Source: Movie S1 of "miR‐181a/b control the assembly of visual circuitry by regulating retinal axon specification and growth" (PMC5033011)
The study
The authors block miR-181a and miR-181b with injected morpholinos in medaka fish (Oryzias latipes) and examine the retina, its connections to the brain and visual behaviour, compared with larvae injected with mismatched control morpholinos.

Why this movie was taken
It is part of the optokinetic response test, which records reflex eye movements to moving surroundings, at 10 days postfertilization. From the file order this is probably the control larva; the miR-181a/b morphant is the other possibility. The larva is held dorsal-up in 3% methylcellulose inside a drum, lit from below with infrared light and filmed with an infrared camera; there is no fluorescent marker. A black-and-white sine-wave grating is projected on the drum wall (85% contrast, 20 cycles/360°, 7.5°/s), reversing direction every 60 s in the full 180 s test. Green text prints the stimulus state and settings. The clip is described as 30 s of the test; which part is not stated. No scale bar.

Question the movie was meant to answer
How do the two eyes move, if at all, while the grating moves around the larva?

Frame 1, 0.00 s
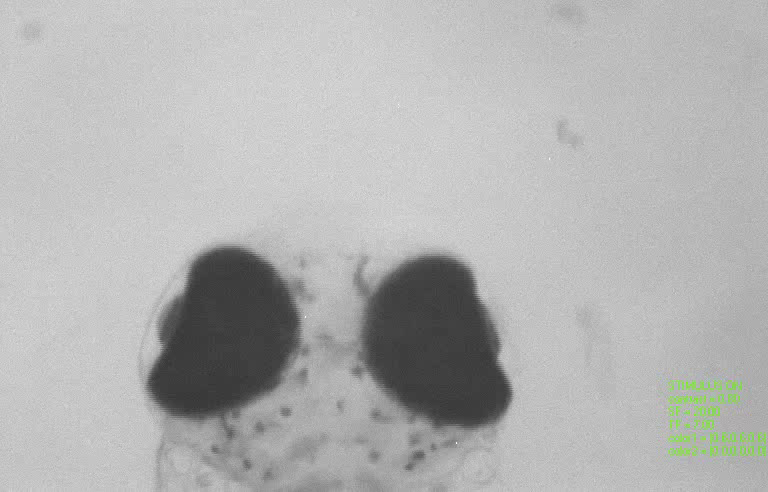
A 10-day medaka larva stabilises its view with the optokinetic reflex. Photoreceptors and retinal circuits detect the moving grating, and ganglion cell axons carry the signal through the optic nerve. In fish generally, the pretectum extracts motion direction and drives brainstem oculomotor and abducens neurons. Paired extraocular muscles, chiefly the medial and lateral recti for horizontal motion, then turn both eyes with the pattern until a fast saccade resets them. A full response therefore needs every link, including the retina and retina-to-brain connections that the study perturbs by blocking miR-181a/b. This larva is probably the miR-181a/b morphant, because the paper's other clip carries the first file number and so should be the control, but the opening frame cannot show it.

The overlay reads stimulus on with a positive value near 7, so the reflex may be under way when the clip opens. Both eyes are opaque, mainly because of melanin in the pigmented epithelium, and each lens bulges from the side of the head. Both eyes point outward and somewhat toward the snout, with the rear rim of each projecting farther sideways than the front rim. Their angles are roughly mirror-symmetric, without an obvious joint deviation to one side. Scattered pigment cells and the skull between the eyes provide a reference for separating eye rotation from head drift. One frame cannot show whether the eyes are tracking, resetting or still.

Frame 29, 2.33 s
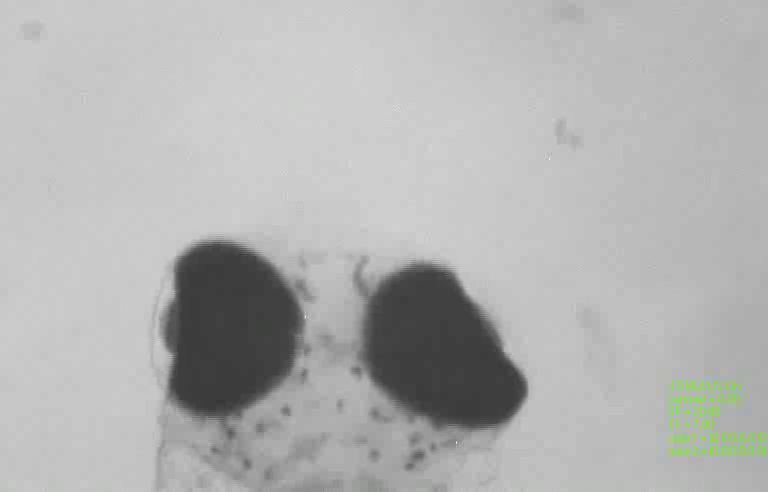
The larva is turning both eyes together, in the smooth slow phase of the optokinetic reflex. The left eye (assuming an unmirrored dorsal view) swings away from the snout until its two rims lie almost level along the body axis, while the right eye turns farther toward the snout. The skull and its pigment cells stay put, so the eyes rotate in their sockets rather than being carried by the head.

Each eye turns gradually by very roughly 13–17° in 2.3 s, without a jump, so no resetting saccade appears. That speed, about 5–7°/s, is close to the grating's 7.5°/s, as expected if retinal slip drives tracking, although the grating itself is out of view. The left lateral rectus and right medial rectus are probably pulling while their antagonists relax. In other vertebrates, abducens internuclear neurons couple this pair. Visual input therefore appears to reach the eye muscles, but this alone does not identify the larva as control.

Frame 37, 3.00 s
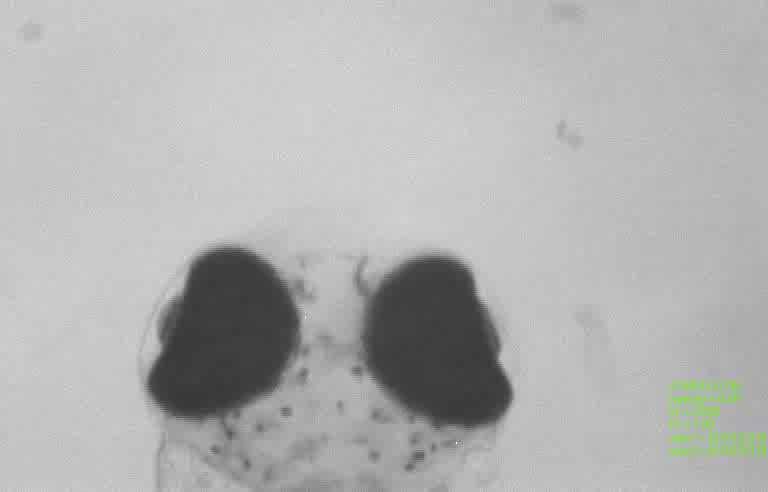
The larva resets its gaze with a fast saccade, then resumes the slow phase. Between 2.33 and 2.42 s both eyes flip back together: the left swings toward the snout and the right away from it, each by about 15–18°, and they add a few degrees more by 2.50 s, while the skull's pigment cells hold still. That is about 200°/s on average, some thirty times faster than the preceding tracking and opposite in direction, so it is a quick phase rather than a reversal of following.

In other vertebrates, brainstem burst neurons drive such resets. Here the left medial and right lateral recti probably pull while the previously active pair relaxes.

Both eyes then creep back the way they tracked before. By 3.00 s the right has turned about 6° toward the snout, the left only about 2° away from it. The right eye starts faster than the grating, so part of its return may be elastic settling after the saccade. The reset restores room for the eyes to follow, leaving them within about 1° of their opening angles.

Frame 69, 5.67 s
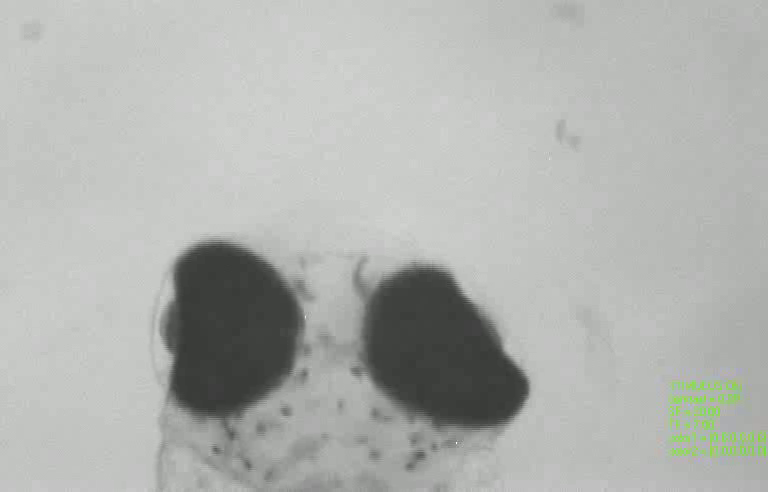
The larva is tracking with both eyes in a second slow phase, which carries them the same way as the first. The left eye turns away from the snout until its rims lie nearly parallel to the body axis, while the right eye turns toward the snout, each by roughly 16–18°. The skull's pigment cells stay in place, so the eyes are rotating in their sockets.

The left eye barely moves until about 3.4 s, then turns steadily. Averaged over the interval, both eyes move at about 6–7°/s, close to the grating's 7.5°/s, with no resetting jump apparent. Retinal slip is probably again driving the left lateral and right medial recti through the pretectum and brainstem. The left eye's late start might reflect weaker drive for turning away from the snout, but once moving it turns faster than the right, at about 8 against 5–6°/s.

The overlay's value stays positive, so the grating has not reversed. The eyes are back near the angles that preceded the last saccade.

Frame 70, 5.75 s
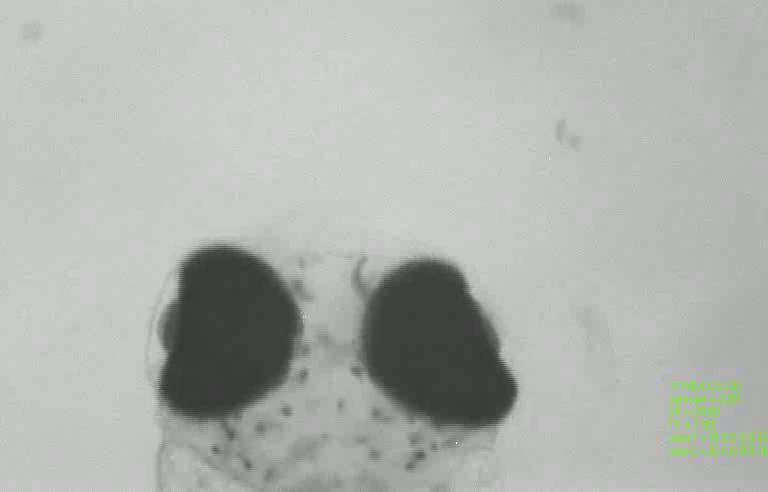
The larva fires a second resetting saccade, ending the slow phase that began after the first. Within 0.08 s both eyes reverse together: the left turns toward the snout, its rear rim swinging outward, while the right turns away from the snout, its rear rim drawing in. The skull's pigment cells do not move, so this is eye rotation.

Each eye covers very roughly 8–11°, averaging at least 100°/s, far faster than tracking and opposite in direction. A brainstem burst is probably again exciting the left medial and right lateral recti while their antagonists are inhibited.

This jump undoes only about half of the preceding slow phase, and the eyes are not yet back to mirror symmetry. The saccade may be smaller than the first, or still in flight. The quick phases come about 3.3 s apart, and their repetition indicates a working slow–fast cycle in both eyes.

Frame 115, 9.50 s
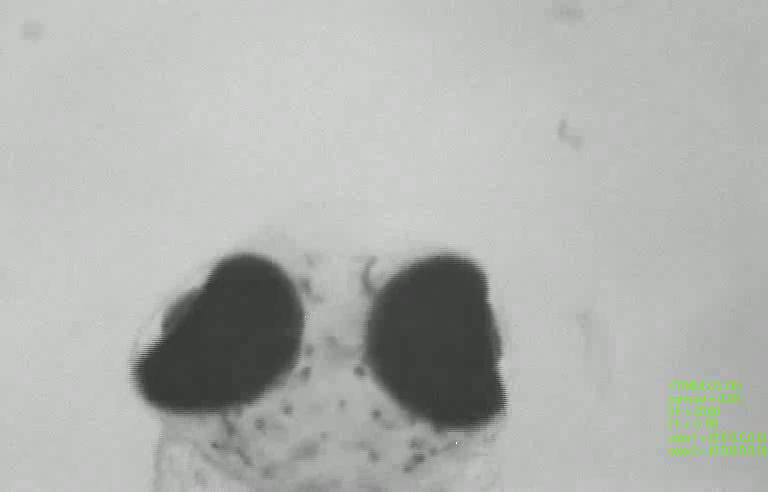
The larva has reversed its following because the grating reversed: the overlay changes from about +7 to −7.5 near 6.1 s. Until about 6.5 s the left eye holds and the right still creeps 2–3° toward the snout, so the 5.75 s saccade was small and the old following outlasted the switch by roughly 0.4 s. Both eyes then turn slowly the other way, the left toward the snout and the right away from it, in the direction that only the resetting saccades took before.

By 9.42 s each has turned about 21–24° at roughly 7–9°/s, near grating speed, with a quicker step of 3–4° around 7.9 s. Opposite-direction motion signals, in fish generally carried through the pretectum, probably now drive the left medial and right lateral recti. From about 9 s the snout also starts to swing to the larva's right, by about 1.5° so far, the same way as the eyes.

At 9.50 s both eyes jump back together by about 3° while the skull does not. This is the start of the first resetting saccade in the new direction, and a small one.

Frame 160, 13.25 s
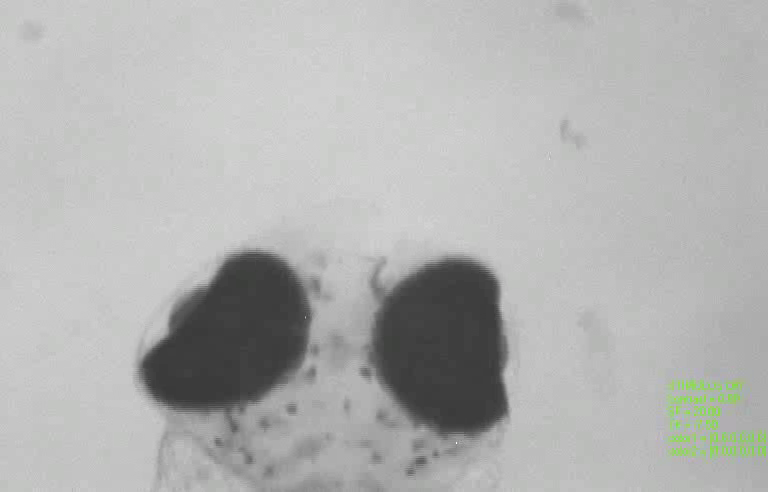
The larva keeps following, but in short strokes broken by a run of small resetting saccades, so the eyes beat about one off-centre position instead of travelling far. Clear joint jumps, left eye away from the snout and right eye toward it, begin at about 10.1, 10.8, 11.8, 12.3 and 13.1 s, each of roughly 4–7°, with slighter ones near 9.9 and 10.5 s. The skull does not jump with them. Between the jumps both eyes turn the other way at about 6–12°/s, at or above grating speed.

Slow drive to the left medial and right lateral recti is therefore still strong. In other vertebrates brainstem burst neurons produce the quick phases; here bursts to the opposite muscles are firing about once a second or faster, but each buys back only a few degrees, against about 20° for the first reset of the clip. The saccadic machinery is triggering often and making small movements, so the eyes stay well to one side.

The snout meanwhile swings a further 3° or so toward the larva's right by about 10.7 s, the same way as the eyes follow, then stops. This head turn could be active or passive in the methylcellulose.

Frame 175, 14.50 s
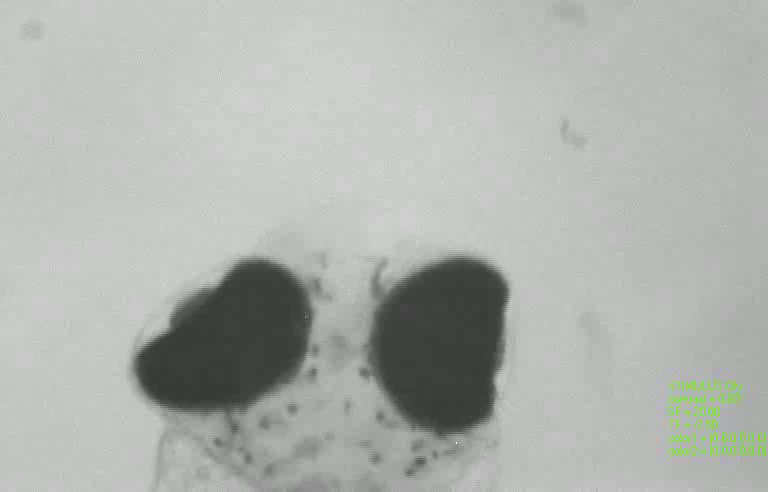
The larva makes its longest slow stroke since the small resets began: from 13.25 to 14.50 s the left eye turns further toward the snout and the right further away from it, with no reset between. The right eye's rear rim, which stuck out beyond the front rim at 13.25 s, now lies inside it, a turn of about 11°. The left eye turns about 7°. The skull's pigment cells stay put, and the movement is gradual, at about 6–9°/s, near grating speed, so this is not a saccade.

Retinal slip is probably still raising drive to the left medial and right lateral recti. Both eyes end farther off-centre than at any earlier moment, about 22° from their opening angles, so the small turning points of the preceding beats were not a mechanical limit. The quick phases were being triggered before the eyes ran out of room.

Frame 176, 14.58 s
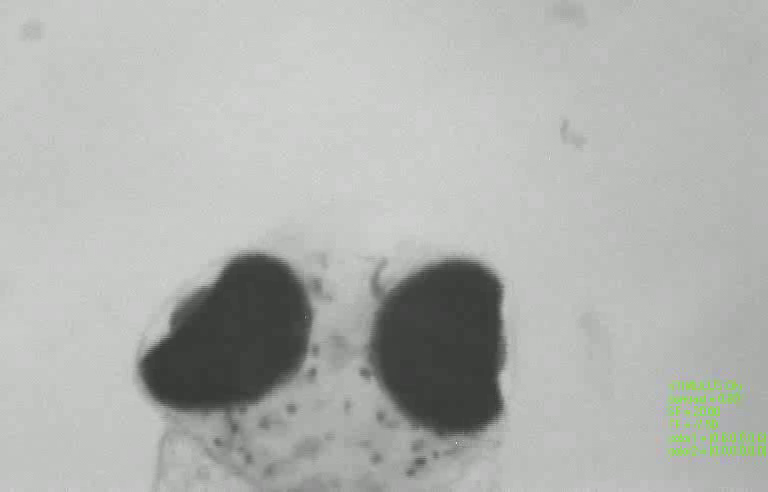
The larva fires another resetting saccade, one of the larger ones since following reversed. In 0.08 s both eyes turn back together: the right swings toward the snout, bringing its rear rim out level with the front rim, and the left turns away from the snout, its rear rim drawing inward. Each covers about 6–7°, averaging some 70–85°/s, opposite to the slow phase just before and about ten times faster. The skull's pigment cells hold still.

The muscle roles are swapped relative to the resets before the grating reversed: a brainstem burst is now probably exciting the left lateral and right medial recti. The switch of quick-phase direction along with slow-phase direction is what an optokinetic reflex should do when the stimulus reverses.

The jump undoes only part of the preceding stroke, leaving both eyes about 16–17° to one side of their opening angles. The saccade is either small or still in flight.

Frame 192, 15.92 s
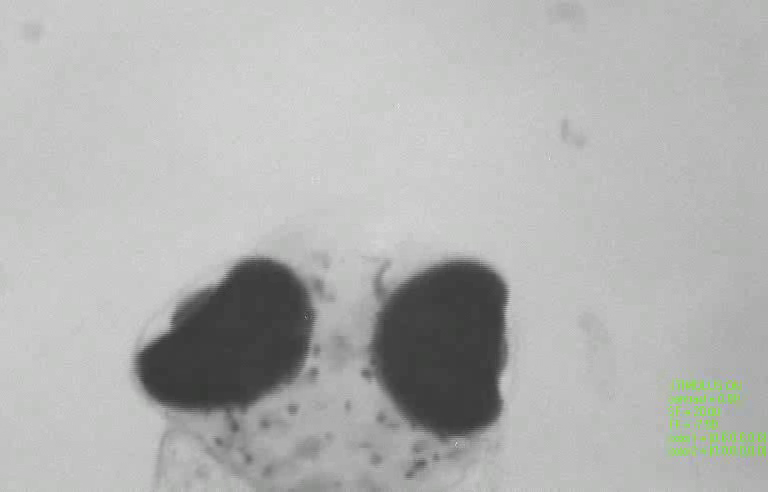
The larva finishes the reset and settles back into slow following, again with the left eye turning toward the snout and the right eye away from it. The right eye moves about 2° further with the saccade until 14.75 s and the left hardly at all, so the jump ended small. From then to about 15.8 s each eye follows through about 6°.

The stroke starts near grating speed but slows, averaging about 4–5°/s against 7.5°/s, so the reflex is probably losing gain. The eyes are again about 20° off-centre, where elastic pull and a leaky brainstem position-holding signal, known in larval zebrafish (PMC5050213), would oppose the drive to the left medial and right lateral recti. At 15.92 s both eyes step back by only 1–2°, perhaps a very small reset. The snout has begun another slow swing to the larva's right. The overlay's negative value has not changed, so the grating has not reversed again.

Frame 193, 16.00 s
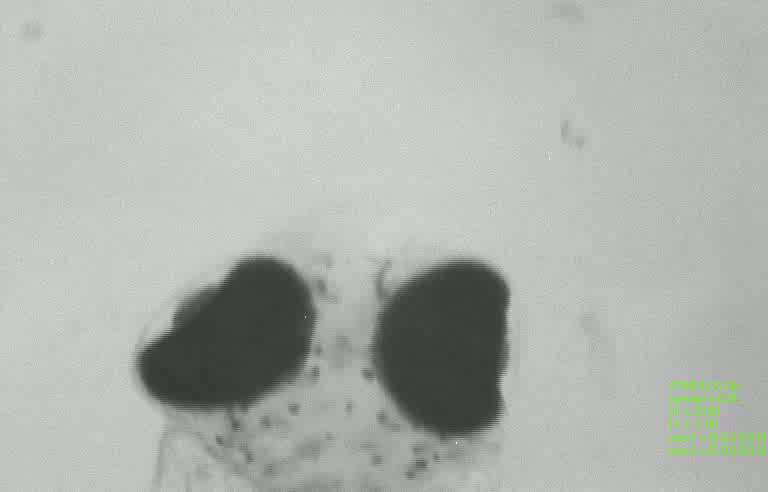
The larva shows no resolvable eye rotation in this 0.08 s step. Both eyes keep their off-centre angles, the left still well toward the snout and the right eye's rear rim just inside its front rim. Tracking at grating speed would turn each eye only about 0.6°, too little to see here, so slow following may be continuing or the eyes may be holding. The clear resets of the preceding seconds covered about 4–9°, so a comparable saccade is excluded.

The skull's pigment cells and both eyes shift together very slightly toward the larva's right, more at the front of the head than at the rear. This is a tiny movement of the head, not oculomotor output.

Drive to the left medial and right lateral recti probably persists, holding the eyes against elastic recoil. The overlay reads stimulus on at about −7.5, so the grating is still set to move in its reversed direction.

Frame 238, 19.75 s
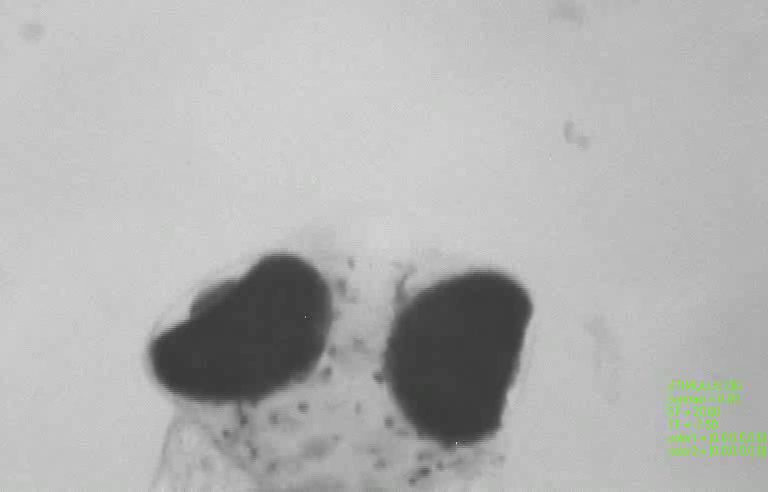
The larva now turns its head along with its gaze: the snout swings slowly to the larva's right by about 4° while the rear of the skull stays nearly in place, carrying both eyes the way they were already following. In space, the right eye turns about 11° away from the snout and the left about 5° toward it. After subtracting the head turn, the right eye rotates about 7–8° in its socket, mostly before 18.5 s, and the left only about 1°.

Drive to the right lateral rectus probably rises, while the left medial rectus mainly holds, perhaps because that eye is already near the farthest angle it has reached. The head turn may be a weak body-turning response to the moving surround, or passive creep in methylcellulose; its match with gaze direction favours the former without proving it.

Gaze averages only 1–3°/s, well below the overlay's 7.5, so substantial retinal slip remains. The quick phases have faded too: only flicks of about 1–2° appear, none clear after about 17.2 s.

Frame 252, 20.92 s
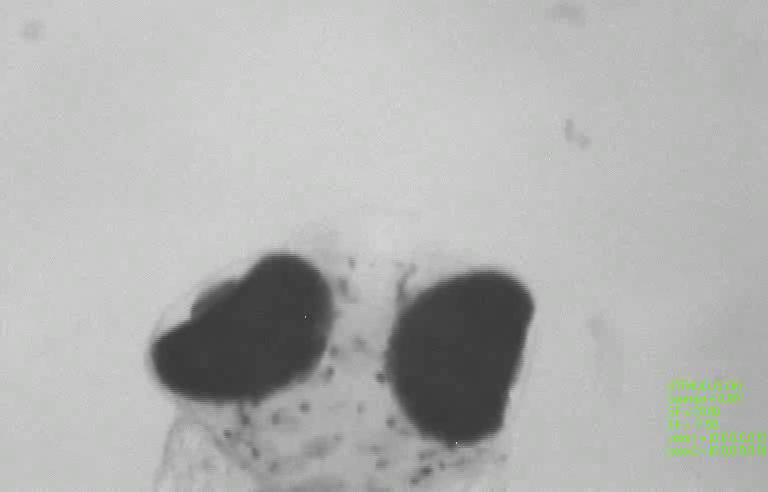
The larva holds both eyes off-centre, and following has stalled. Over 1.17 s neither eye rotates by more than about 1° relative to the skull: the left stays turned far toward the snout and the right far away from it. A grating moving at 7.5°/s would have covered nearly 9°, and the overlay still reads stimulus on at that value, so nearly all of this motion goes uncompensated as retinal slip.

The eyes do not yet recoil clearly toward the centre either, so tonic firing to the left medial and right lateral recti is probably balancing orbital elasticity. No reset occurs, although the small resets of a few seconds ago began from similar or less extreme angles. Eccentricity and slip together are therefore not enough to trigger a saccade here.

The head turn has also nearly stopped: the eyes and the skull's pigment cells shift together only slightly toward the larva's right. Its stopping along with gaze fits a shared visual drive, but passive creep that has run its course would look the same.

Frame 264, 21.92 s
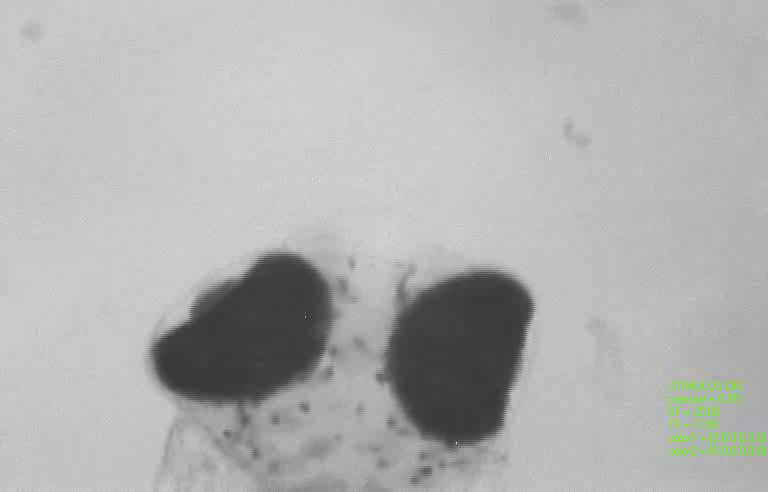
The larva keeps both eyes parked off-centre for the whole second, with the left turned far toward the snout and the right far away from it. Neither eye turns by more than about 0.5° against the skull's pigment cells, and the head turn has stopped too. A grating at 7.5°/s, which the overlay still shows, would have moved about 7.5°, so following is essentially absent. The near absence of recoil suggests that tonic drive to the left medial and right lateral recti persists.

At 21.92 s the outer margins of both eyes become combed while the eyes keep their angles to within a fraction of a degree. In this interlaced recording that could be a tremor or a very small flick, but it is not the displacement of a resetting saccade, which moved the eyes by several degrees when following was active. The burst system is therefore silent, or nearly so, although slip continues.

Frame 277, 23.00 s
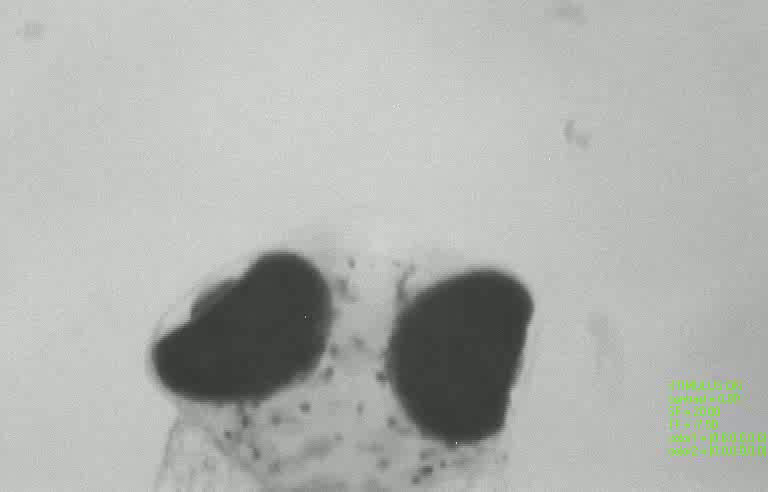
The larva keeps both eyes parked off-centre for another 1.1 s, and no reset follows. The left eye stays turned far toward the snout and the right far away from it. Neither rotates by more than about 1° against the skull, and the head turns back only a fraction of a degree. The combing seen at 21.92 s passes without a jump in eye position.

With the overlay still at 7.5°/s, the grating should have moved about 8°, nearly all of it left as retinal slip. Following has now been nearly absent for about three seconds, while tonic firing to the left medial and right lateral recti probably still resists elastic recoil. The earlier cycles show that the pathway can work, so this is probably a lapse in drive rather than a fully broken link. Larval zebrafish also lose slow-phase speed during sustained optokinetic stimulation, through habituation and adaptation (PMC6910917), though usually from longer exposure; low arousal or a weakened circuit are alternatives.

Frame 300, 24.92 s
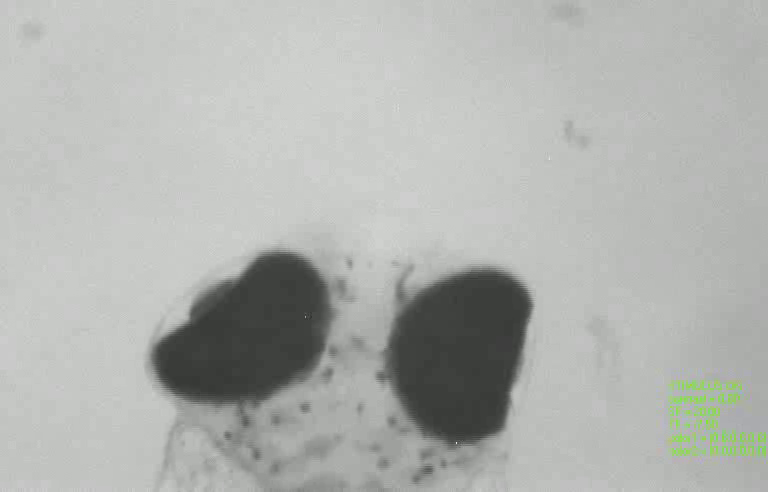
The larva still makes no following movement and no reset, but its eyes have begun to slip back toward the centre. Over 1.9 s each turns about 1.4° against the skull, the left away from the snout and the right toward it, opposite to the direction it had been following. Since the stall began at about 20 s, the slip adds up to some 2–3° in each eye, roughly 0.5°/s. The head barely turns. At the 7.5°/s that the overlay shows, the grating has travelled about 14° uncompensated.

The simplest reading is that the brainstem position-holding signal to the left medial and right lateral recti is leaking, so elastic tissue in the orbit pulls the eyes slowly home. In larval zebrafish in darkness such drifts run with time constants of only about 2–4 s (PMC5050213). These eyes slip far more slowly, so weak visual drive or the lit, structured surround may be topping up the signal, or this medaka's integrator may be more stable.

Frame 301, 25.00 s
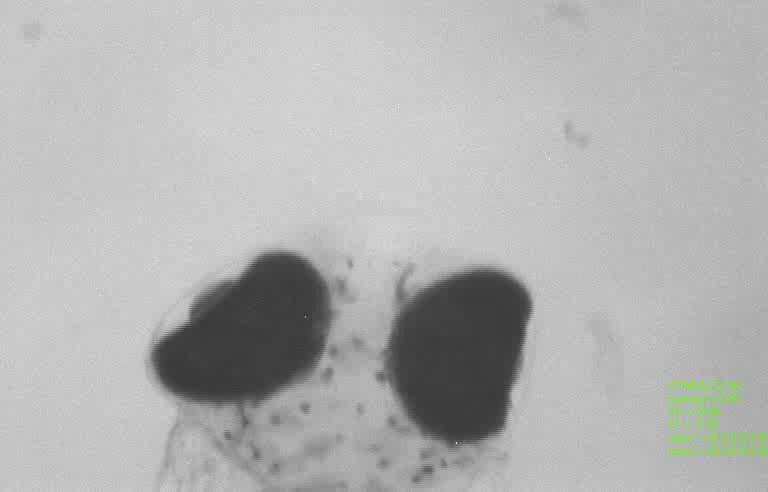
The larva keeps both eyes off-centre, with no resolvable rotation in this 0.08 s step: the left eye stays turned far toward the snout and the right far away from it, while the skull's pigment cells hold still. The slow slip toward the centre would add less than 0.1°, and tracking at grating speed only about 0.6°, so this step cannot show whether either is happening. It does exclude a reset, even one of the small kind, which covered several degrees in about the same time.

The overlay reads stimulus on with a value near −7.5, so a switched-off stimulus is an unlikely reason for the long stall, if the text reflects what the drum is showing. A lapse in the drive from retinal slip to eye movement remains more likely, with tonic firing to the left medial and right lateral recti probably still holding most of the eccentric position.

